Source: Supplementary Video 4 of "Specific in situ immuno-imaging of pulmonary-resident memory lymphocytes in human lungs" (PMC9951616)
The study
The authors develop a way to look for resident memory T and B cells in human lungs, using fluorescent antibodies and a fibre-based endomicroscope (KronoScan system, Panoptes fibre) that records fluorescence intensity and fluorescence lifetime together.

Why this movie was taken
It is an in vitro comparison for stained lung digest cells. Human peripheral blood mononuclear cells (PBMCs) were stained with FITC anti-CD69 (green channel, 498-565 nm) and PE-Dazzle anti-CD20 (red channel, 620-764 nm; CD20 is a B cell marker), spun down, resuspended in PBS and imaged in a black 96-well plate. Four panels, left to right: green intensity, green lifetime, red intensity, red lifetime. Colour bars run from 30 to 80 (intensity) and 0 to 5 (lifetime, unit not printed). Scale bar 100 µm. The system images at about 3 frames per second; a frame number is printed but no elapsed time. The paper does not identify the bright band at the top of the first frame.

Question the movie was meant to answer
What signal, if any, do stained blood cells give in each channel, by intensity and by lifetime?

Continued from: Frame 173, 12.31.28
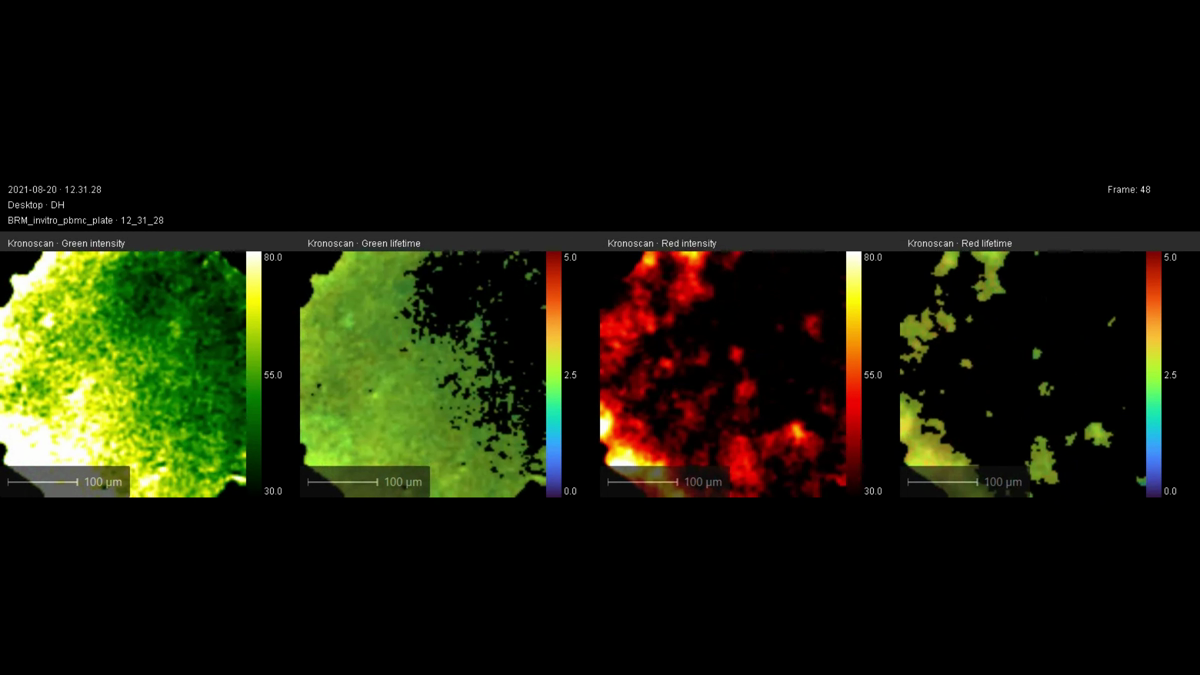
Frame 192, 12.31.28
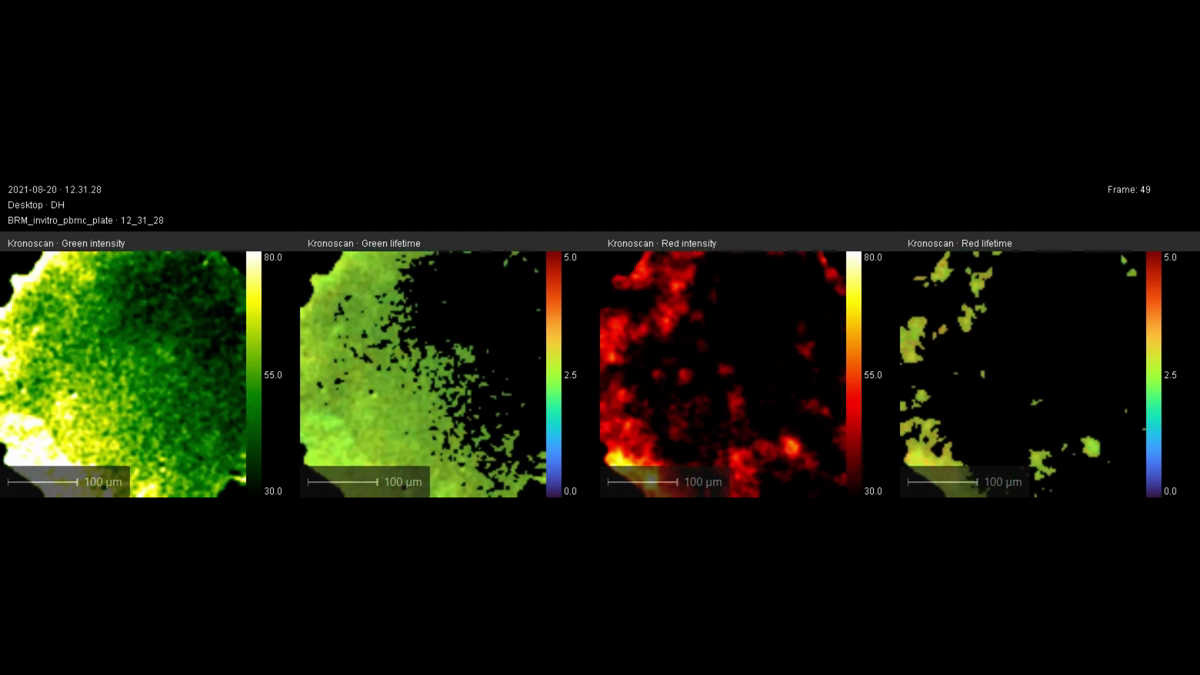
The labelled suspension keeps thinning, now in both channels together, which again fits dense material receding from the fibre by flow or probe lift; one frame step is too short for the PBMCs to lose either antigen. The CD20 signal at the corner drops out of saturation and the broad clump near it breaks up. One compact CD20 clump, roughly 25-30 µm, stays bright while shifting about 20 µm, as expected of a B cell aggregate carried as a unit, though trapped antibody could look similar.

The CD69 glow contracts toward the corner and uncovers few cell bodies. One brightening lies about 10 µm from a CD20 body and may be the dual-signal body seen just before, some 20 µm away. Small dark and bright specks within the glow hold their places while it fades, so part of its speckle probably comes from the fibre cores, not cells.

CD69-channel lifetime remains about 2.5 despite dimming. CD20 bodies read about 2.5-3.1, most near 2.75, and the corner about 2.9, so there is little support for lifetime separation here.

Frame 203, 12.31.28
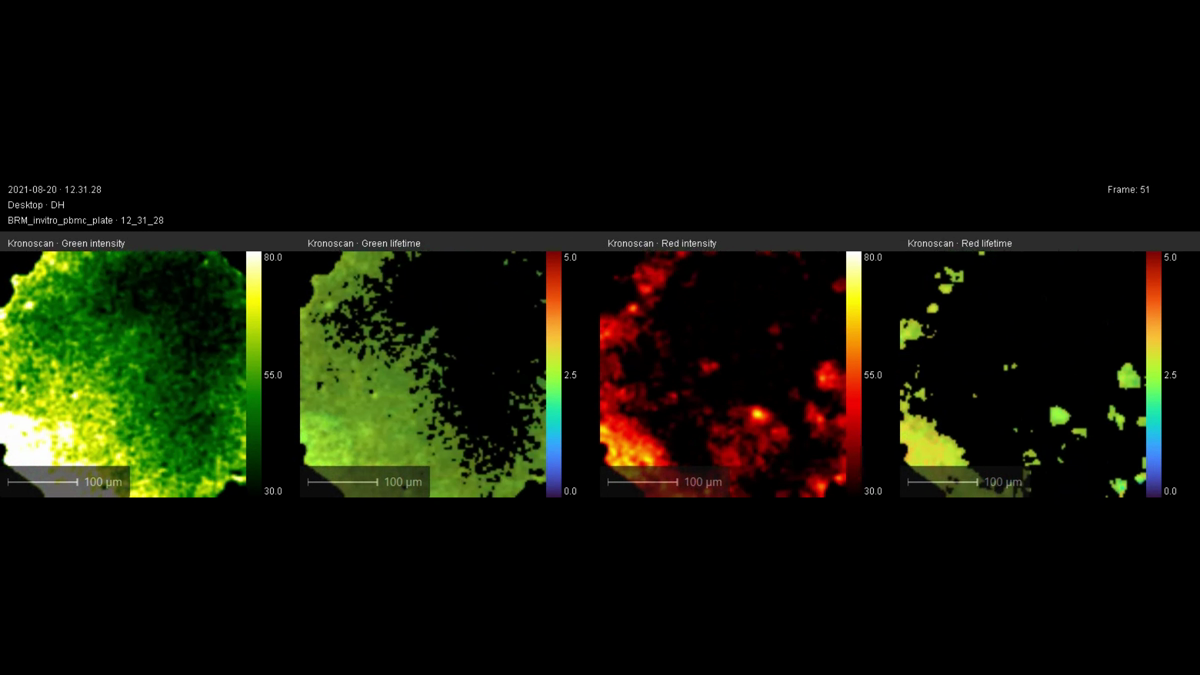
The suspension is being redistributed rather than simply thinning: the CD69 glow retreats further toward the corner while CD20 bodies gather across the view from it. The known compact clump drifts only about 10 µm in the first step. In the second, a bright clump lies perhaps 60 µm away, either the same one in an accelerating flow or a newcomer, and further bodies appear along the far edge. This fits labelled B cells or aggregates brought in by uneven flow.

A compact CD69 body about 13 µm across now appears within the glow, bright enough to reach the top of the display, and a CD20 signal lies within about 8 µm of it. It could be a CD69-bearing B cell or small clump, a B cell beside another cell, or a dead cell binding both antibodies. The CD20 bodies along the far edge have no such partner and lie where the glow is weak, so FITC spillover is an unlikely source of their signal, though trapped anti-CD20 is not excluded.

The arriving CD20 bodies read near 2.6, while the broadening corner material reads about 2.9. The same corner reads only about 2.5 in the CD69 channel, so simple FITC spillover does not readily explain its longer CD20-channel lifetime; another background source or mixed fluorophores might.

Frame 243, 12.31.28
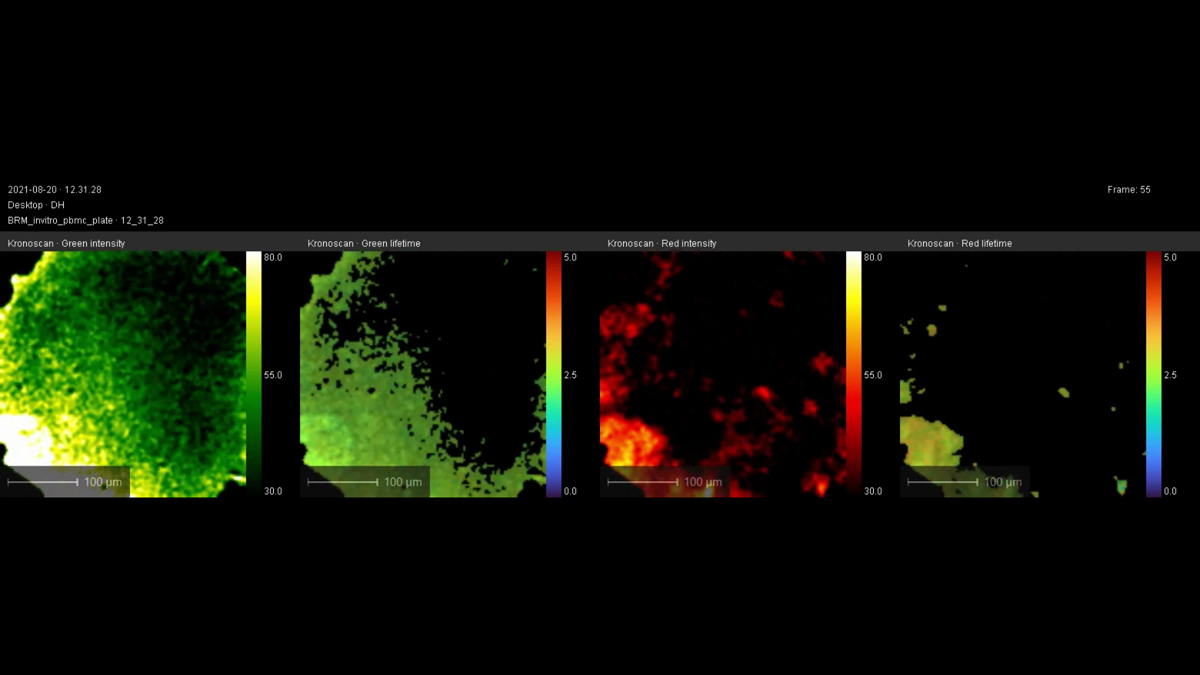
The CD20-labelled bodies, probably B cells or small aggregates, are now drifting as a loose group rather than being scattered, while one body carrying both signals stays in view. Over about 1.3 s, three CD20 neighbours keep their order while moving roughly 20-30 µm, with a near pause midway. Their spacing tightens somewhat, so they are not rigidly joined. Probe movement over a layer of settled cells, or a slow, gently shearing current, would explain this.

The dual-signal body, about 14 µm across, moves some 20 µm in the first step and then 4-9 µm per step. Its CD69 and CD20 signals stay within about 8 µm of each other and dim together at the end. A fibre feature would not travel, so this is probably one object: a CD69-bearing B cell or small clump, or a dead cell or debris holding both antibodies. The three neighbours still have no CD69 match.

All three dim and shrink, the central clump most in the first step, probably because they leave the collection depth. The corner's CD20 signal fades, then rebrightens into a compact patch as the group dims, so withdrawal is not uniform.

The bodies start near 2.6 in lifetime against about 2.9 at the corner, and by the end read nearer 2.8, although few pixels remain to judge. The dual-signal body's CD69-channel lifetime, 2.4-2.5, matches the glow around it.

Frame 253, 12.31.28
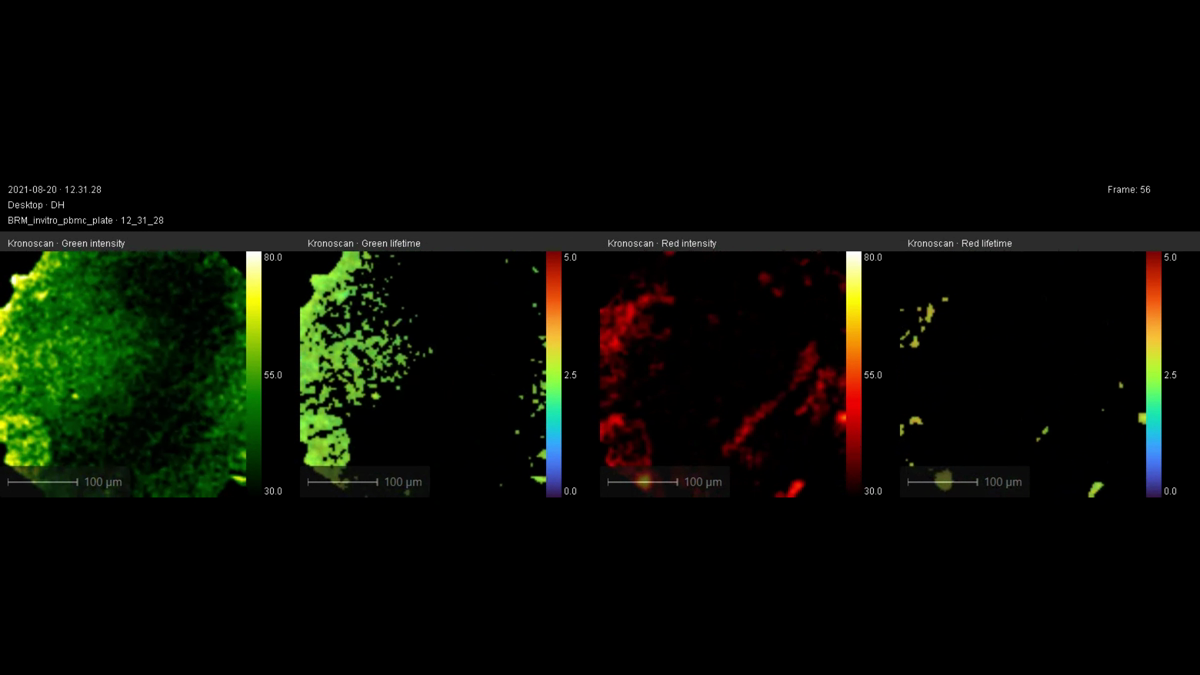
The labelled suspension is being exchanged again: the dense corner material recedes in one frame step while CD20-labelled material arrives on the opposite side. There a chain of small bodies, at least 150 µm long, appears as the earlier loose group disappears. It may be B cells or aggregates drawn out along a flow boundary, or trapped antibody, since the CD69 channel gains only a weak glow beyond it and no bodies matching the chain.

The compact dual-signal body remains, some 15-20 µm from its last position. It still stands clear of the fading CD69 glow, but its CD20 signal is weaker.

As the CD69 glow falls, the corner patch leaves saturation with almost the same sharp outline. Moving cells would not keep it, so material on the fibre, or fibres with different sensitivity, probably shapes the patch; I should not have used the corner as a plain background reference for lifetime. A CD69-channel speck about 10 µm across also shows, without a CD20 match, in the place it has held throughout, so it is probably a fibre feature.

CD20-channel lifetime at the corner is about 2.9, and the chain's few readable pixels are about 2.5-3, so separation is again slight.

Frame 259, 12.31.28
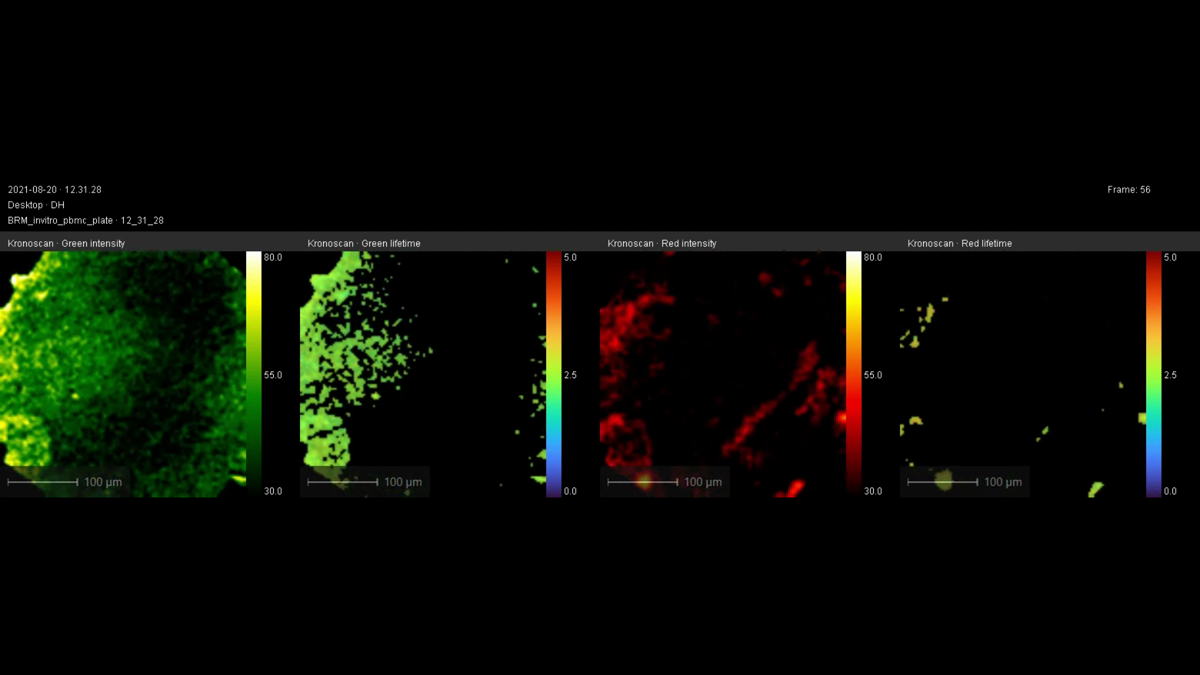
The PBMC suspension shows no change here, and this says nothing about whether the cells have settled. The printed acquisition number stays at 56, so the movie is holding a single recorded frame. The chain of CD20-labelled bodies, the retreating CD69 glow and the corner patch all keep their places and brightness because no new sample of the cells was taken. The pause therefore cannot tell us whether flow has stopped, whether the chain is attached, or whether either label is stable.

The held frame still leaves the chain without matching CD69 bodies. Its few readable CD20-channel lifetime pixels cannot separate B cells or aggregates from trapped antibody. The next newly acquired frame will be the test: a chain carried along by fluid should shift or break up, whereas material stuck to the fibre should stay in place.

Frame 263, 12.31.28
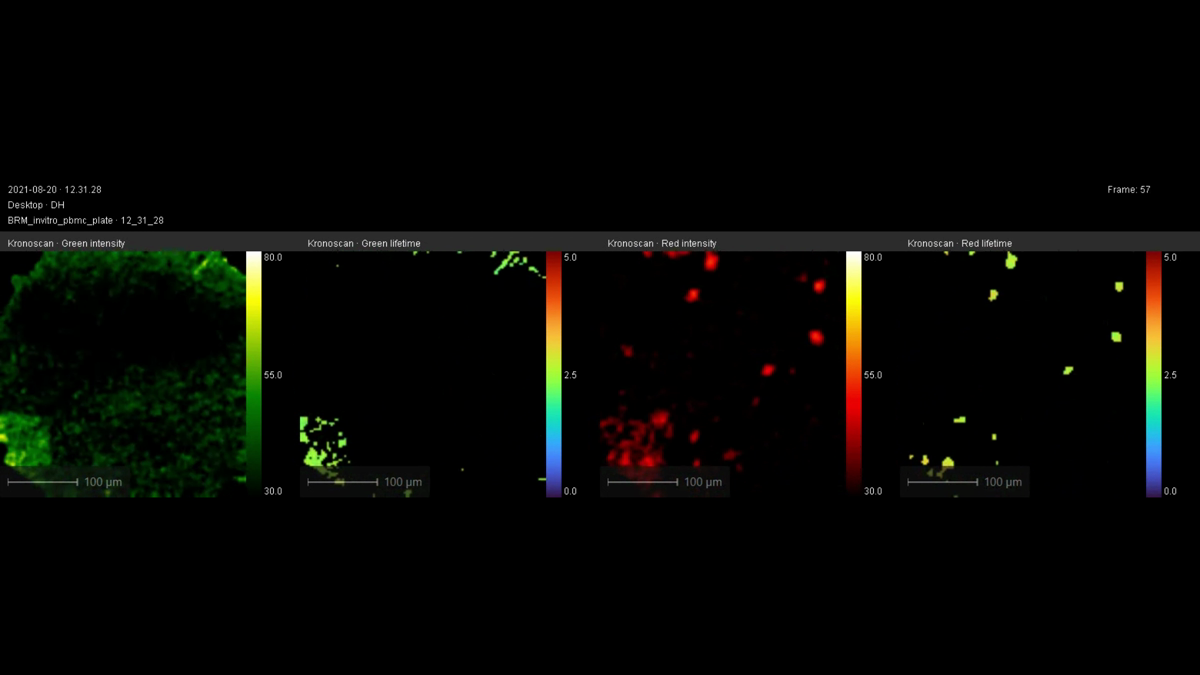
The dense labelled suspension has cleared from most of the fibre's reach, and a sparse set of cells has replaced it. In one new frame the chain of CD20-labelled bodies is gone, so it was carried by fluid or probe movement rather than fixed to the fibre. Several separate, compact CD20 bodies now lie across the view, roughly 13-17 µm wide. Stained lung digest cells measure about 11-14 µm through the same kind of fibre (Supplementary Video 2), so these are the best candidates yet for single B cells.

They brighten just as the CD69 glow collapses, and most have no matching CD69 body; the dual-signal body seen before has also left. This is the clearest evidence so far that the two signals have different sources and that FITC spillover does not make the CD20 bodies; antibody aggregates remain possible.

The CD69-channel corner patch keeps its outline, favouring a fibre feature. With little haze around them, the separate CD20 bodies read about 2.6-2.9, against about 2.8 at the corner, so lifetime separation has essentially gone.

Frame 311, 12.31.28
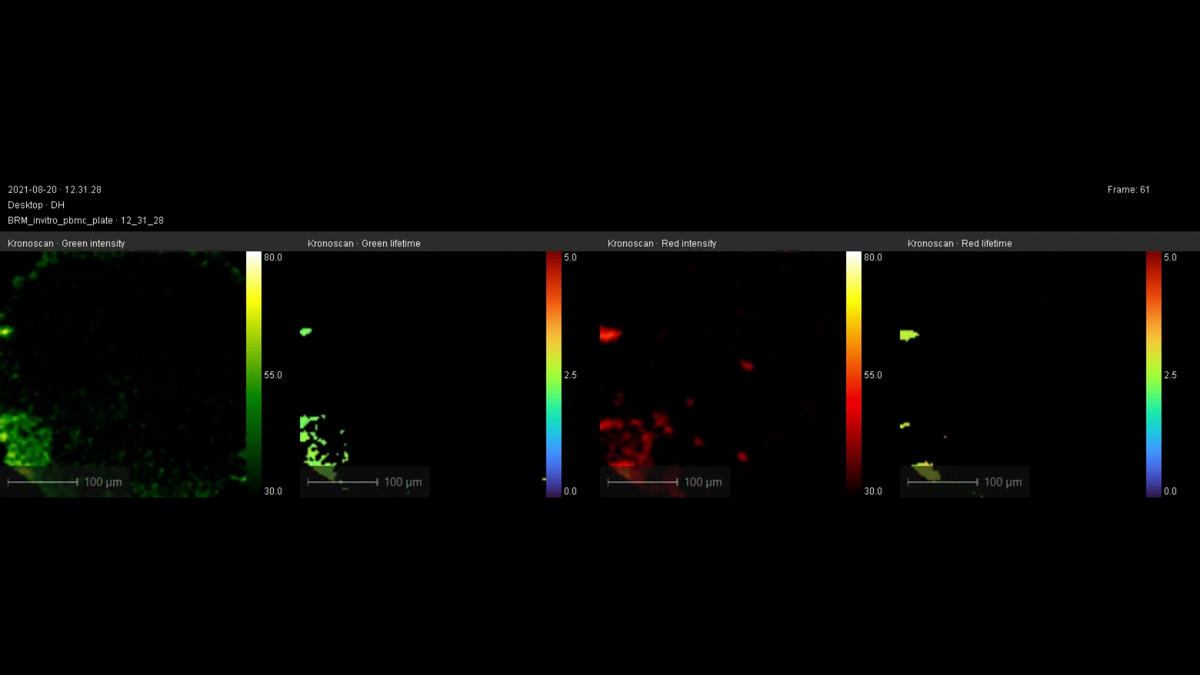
The CD20-labelled cells are leaving the fibre's reach, while one body at the edge gives signal in both channels. Over about 1.3 s the scattered CD20 bodies, probably B cells, shift unevenly and dim to a few faint ones. One central body fades and partly rebrightens near the same place, so changing depth, not just sideways flow, probably contributes.

The edge body appears in the CD20 channel first and stays within about 15 µm, with a CD69-channel match that is faint at first and compact and bright by the end. It is a cleaner match than the earlier dual-signal body, because there is little CD69 haze around it. Its CD69 signal rises while its CD20 signal hardly changes, which does not fit a fixed share of FITC leaking into the CD20 channel, although the border of the view may cut off part of it. It could be a CD69-bearing B cell or clump, or a dead cell or autofluorescent debris holding both labels.

The CD69 haze fades gradually, while the corner's CD20 signal strengthens slightly before weakening. Lifetime does not identify the dual-signal body: about 2.2-2.4 in the CD69 channel, like the haze, and 2.7-3.1 in CD20, overlapping the corner's 2.8-3.1.

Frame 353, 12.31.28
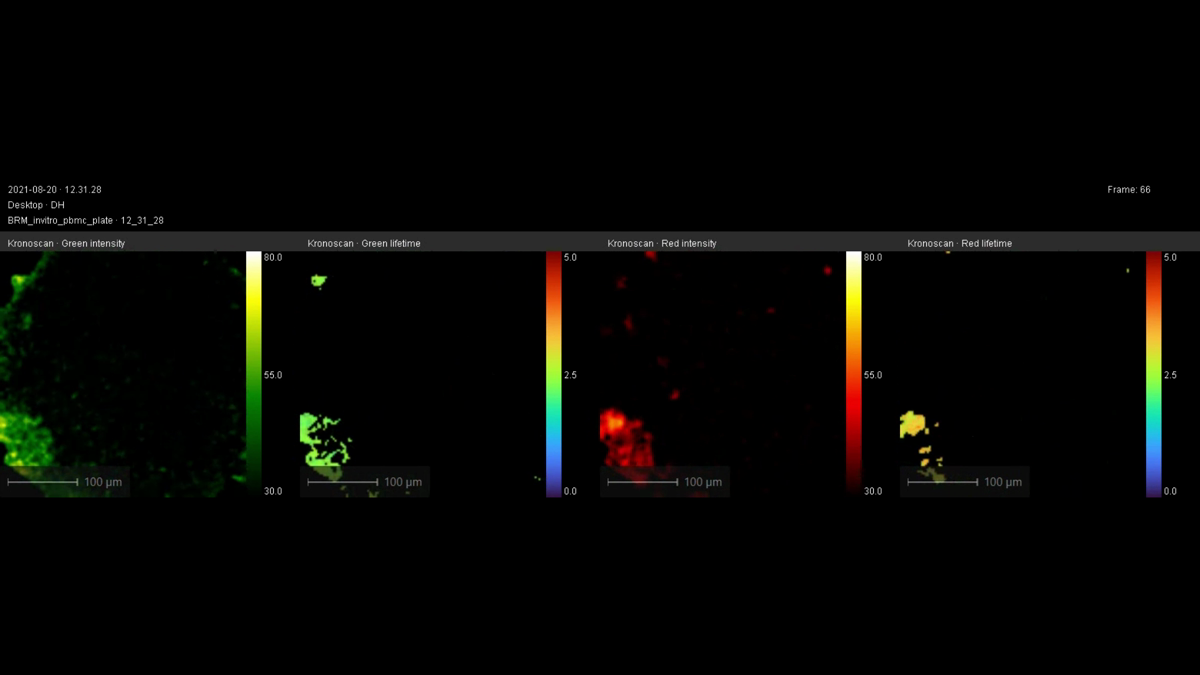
The body carrying both signals is probably one moving object: in the first step its CD69- and CD20-channel signals shift inward together by roughly 25-30 µm, the CD69 part dimming more. Co-movement makes a fibre feature unlikely, but cannot tell a CD69-bearing B cell from a dead cell or debris. After that only weak traces remain near it, until a compact CD69 body about 15 µm across shows again within about 10 µm of where it was lost, now with only a faint CD20 signal. It may be the same object returning to the collection depth, or another cell.

Fluid or probe movement brings labelled material back over about 1.7 s. CD20 clumps pass briefly along one edge of the view, and the CD69 glow surges along one side before fading nearly to its starting level. The corner's CD20 signal lasts longer and its interior pattern changes within almost the same sharp outline, as expected if material passes across a fixed region of the fibre.

The corner's CD20-channel lifetime rises only slightly, from about 3.0 to 3.1, and stays there as the CD69 glow falls, which gives little sign of simple spillover. A second CD69 spot, on the glowing fibre border, stays fixed and is probably not a cell.

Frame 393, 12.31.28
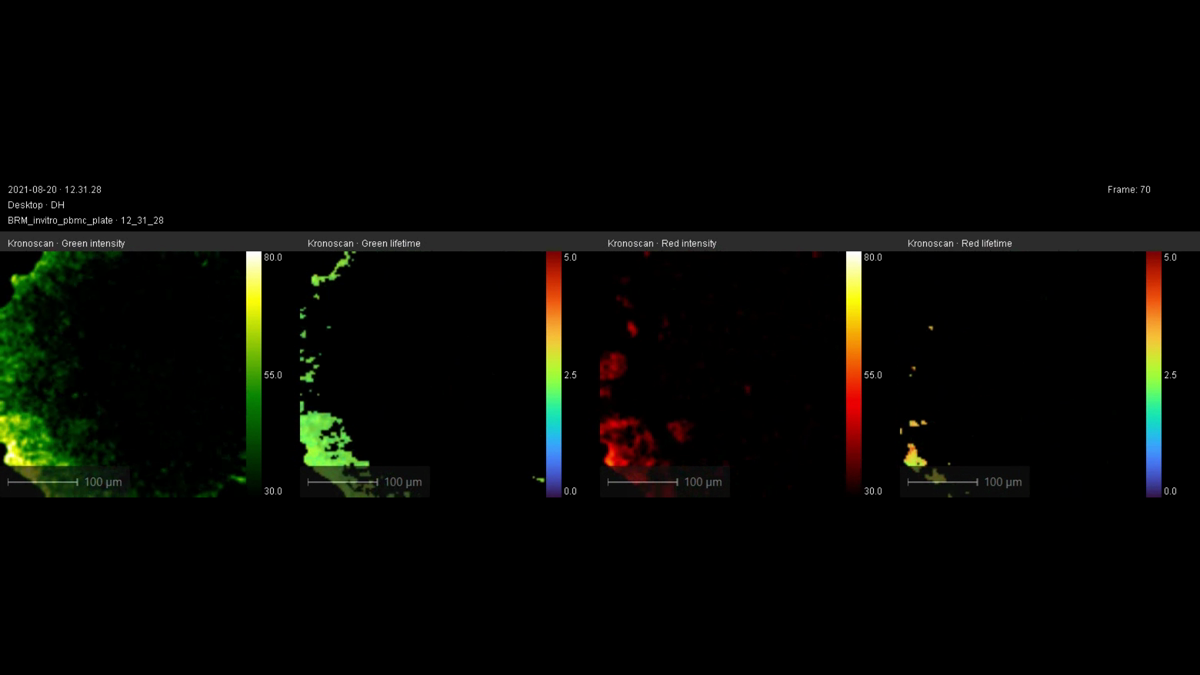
Flow or probe movement is exchanging the stained suspension again, and its two signals do not change together at the corner. Over about 1.3 s the corner's CD20 patch rearranges and weakens slightly, while the CD69 glow, at first faint, surges up that side in one frame step, saturates part of the corner and partly retreats. During the surge itself the corner's CD20 signal hardly changes. This is evidence for separate sources, again arguing against simple FITC spillover.

CD20 bodies and clumps up to about 30 µm across, probably B cells, aggregates or trapped antibody, arrive with the surge. As the glow retreats, the one beside the corner overlaps a faint CD69 patch. A smaller body, 10-16 µm across, shows both signals in three of these four frames, shifting by about 20-30 µm between sightings, within the region where the earlier dual-signal body moved. It may be the same object; a CD69-bearing B cell, a dead cell or nonspecific binding could explain it. The CD69 spot on the fibre border returns in place, favouring a fibre feature.

CD69 lifetime stays about 2.3. The corner's CD20 readings go from a fairly even 3.0-3.3 to fewer, more scattered pixels of about 2.9-3.7, and the clumps show too few to separate.

